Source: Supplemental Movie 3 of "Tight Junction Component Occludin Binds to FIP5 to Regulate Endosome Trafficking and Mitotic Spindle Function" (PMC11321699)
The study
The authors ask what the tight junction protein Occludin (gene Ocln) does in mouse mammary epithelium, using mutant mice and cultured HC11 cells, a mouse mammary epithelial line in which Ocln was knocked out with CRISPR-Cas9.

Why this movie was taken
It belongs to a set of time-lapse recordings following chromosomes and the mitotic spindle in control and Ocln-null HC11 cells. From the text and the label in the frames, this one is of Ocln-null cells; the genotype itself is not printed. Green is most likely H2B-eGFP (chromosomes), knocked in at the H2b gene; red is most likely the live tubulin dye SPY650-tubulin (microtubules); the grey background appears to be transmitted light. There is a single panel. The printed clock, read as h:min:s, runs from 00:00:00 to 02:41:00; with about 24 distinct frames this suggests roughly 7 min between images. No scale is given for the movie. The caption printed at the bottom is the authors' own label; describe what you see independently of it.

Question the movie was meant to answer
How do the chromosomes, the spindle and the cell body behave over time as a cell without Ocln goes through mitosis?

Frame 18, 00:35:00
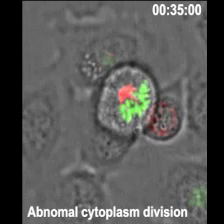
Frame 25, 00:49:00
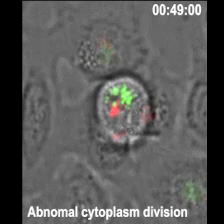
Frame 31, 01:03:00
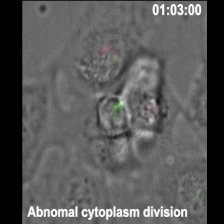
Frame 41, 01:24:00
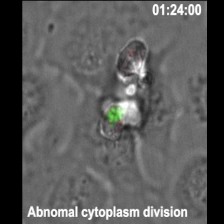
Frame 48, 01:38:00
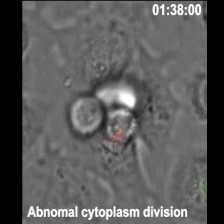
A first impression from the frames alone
The division axis may be steeply tilted out of the culture plane, hiding a real anaphase. Seen: between 00:35 and 00:56 the cell outline narrows, the H2B array looks smaller, and by 00:56 chromosomes overlap the tubulin cone instead of standing off from it as at 00:35. At 01:03 a compartment already about the size of a later daughter holds a small H2B mass. A neighbouring lobe stays bright and far out of focus from about 01:38 to 02:13, comes toward focus ruffled at 02:20, and a second nucleus is clear in that place at 02:27. Inference: a spindle pointing largely along the optical axis explains the one-pole views, the missing plate, the shrinking cross-section, the hidden sister and the final pair of similar nuclei. The primary defect would then be spindle orientation or adhesion, not monopolarity. A changing focal plane could produce the shrinkage by itself.

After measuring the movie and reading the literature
Hidden second nucleus, but no proven tilted spindle
In one filmed cell lacking Occludin, a second nucleus was probably already there but outside the thin optical slice; the movie cannot show that the spindle stood on end, because the slice level through the cells changed over the same minutes.

The test that would settle this, depth data or a pole marker in this cell, cannot be run, so a tilted division axis remains untested. All that follows concerns one cell.

The sequence described is partly there. The outline narrows by about a fifth, but from the first image, and the chromosome area is as low at 14 min as late on. The claim that chromosomes come to overlap the tubulin cone fails as a trend: they stand off more at 49 than at 35 min, and overlap as much at 0-7 min as at 56 min.

The H2B-negative round neighbour is a good control. Its tubulin is a ring at first, a disc at 42-49 min and gone by 56 min, as when a slice leaves a sphere. Flat neighbours' nuclei also come in and out of view. So the slice level, or the cells' height, changed while the mother appeared to shrink. Lobe blur is not special either: the anucleate round body was equally blurred for part of that time.

What survives is a hidden second chromatin mass, 1 of 1 event. The second nucleus appears at 02:27 in the place of the lobe at 630 px, while the lower nucleus hardly changes (480, 454, 515 px), and both end equal. It was very likely already separate and out of slice. The separation itself was not seen, and it requires no particular axis.

For the axis the counts are weak. Two tubulin foci flank chromatin in 1 of 9 mitotic images, 5-6 um apart, and the focus jumps to the opposite side in 2 of 8 steps, which chance gives with probability 0.07. Against this, 8 of 9 images show one main focus, the pair at 21 min merges at the lowest threshold, and a pair at 7 min is not opposite. The cone also lies 3-5 um sideways from the chromosomes in several images, which argues against a vertical spindle. A tilted, wobbling spindle and a monopole that became bipolar late are about equally likely. The same detector finds two poles in both in-plane divisions of Movie 1. No other movie opened repeats the sequence.

The paper shows this cell as Fig 3D, with no mention of tilt. Separately it plots more tilted spindles in Ocln-null fixed cells, up to about 50 degrees, and tilt after OCLN loss was already reported elsewhere. What is left is a caution about one example: the final anucleate body may be the neighbour seen at time 0, though its identity cannot be followed.

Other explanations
1) Monopolar or collapsed spindle until about 00:56, then late bipolarisation or irregular exit into two chromatin masses: about 40%. For: one main focus in 8 of 9 images; Movie 2 (null) has one central focus, while the same detector finds two opposite poles in many metaphase images of both Movie 1 cells. Against: two foci at 21 min; two similar final nuclei.
2) Change of slice level or cell height explains narrowing, H2B shrinkage and blur: about 85%. It does not by itself create a second nucleus and is compatible with either spindle reading.
3) The second nucleated body is another cell that moved in: about 10%. For: no green in the lobe at 140 min, only 7 nominal minutes earlier, and bodies move tens of pixels between images. Against: continuity of place with the lobe.
4) One mass cut by the furrow, or fragmentation in a dying cell: about 10%. For: violent blebbing at 01:10. Against: round final nuclei of 449 and 450 px.
5) Neighbour mistaken for a division product: an H2B-negative round cell touches the mother at 0 min and a round H2B-negative body is in the final trio. Identity cannot be followed through 01:03-01:31.

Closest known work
Nearest: PMC11321699 (source, opened): Ocln-null HC11 spindles more tilted in fixed cells; differs in not linking tilt to this live cell.
PMC6890460 (opened): loss of full-length OCLN gives weaker, shorter astral microtubules, prolonged M-phase, spindle tilts in human stem cells and skewed cleavage planes in mouse cortex, and cites Odenwald 2017 for MDCK. Same claim at population level.
PMC10729819 (opened): MCF-10A mammary cells without cell-cell adhesion show tilted, oscillating spindles, blebs and unequal daughters; different cause.
PMC6855566 (opened): MYO5B loss tilts spindles up to 40 degrees and places cells on top of the layer; different gene.
PMC4560831 (opened): JAM-A loss almost randomises spindle angle.
PMC4949487 (opened): adhesion changes spindle tilt by only a few degrees.
PMC7758162: search entry only, not opened.
Left as new: only the possible re-reading of one published example cell (Fig 3D), with a hidden second chromatin mass.

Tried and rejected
Outline and H2B area as measures of tilt: rejected, the slice level changes over the same minutes. Chromosome-cone overlap as a trend: rejected, it fluctuates. Opposite jumps as proof of two poles: rejected, 2 of 8 steps, chance 0.07. Two foci as proof of two poles: 1 of 9 images, merging at the lowest threshold, with a non-opposite pair at 7 min. An angle from the 5-6 um focus separation: not trusted, one image, lower focus inside the rosette. Bearings are also affected by an aspect stretch of the movie (cell 61 x 72 px here, nearly round in Fig 3D; corrected). Summed green as DNA content: not usable in single display-scaled slices. Automatic registration fails after 01:10 because bodies move. Positive control: the detector recovers two opposite poles in both Movie 1 cells.

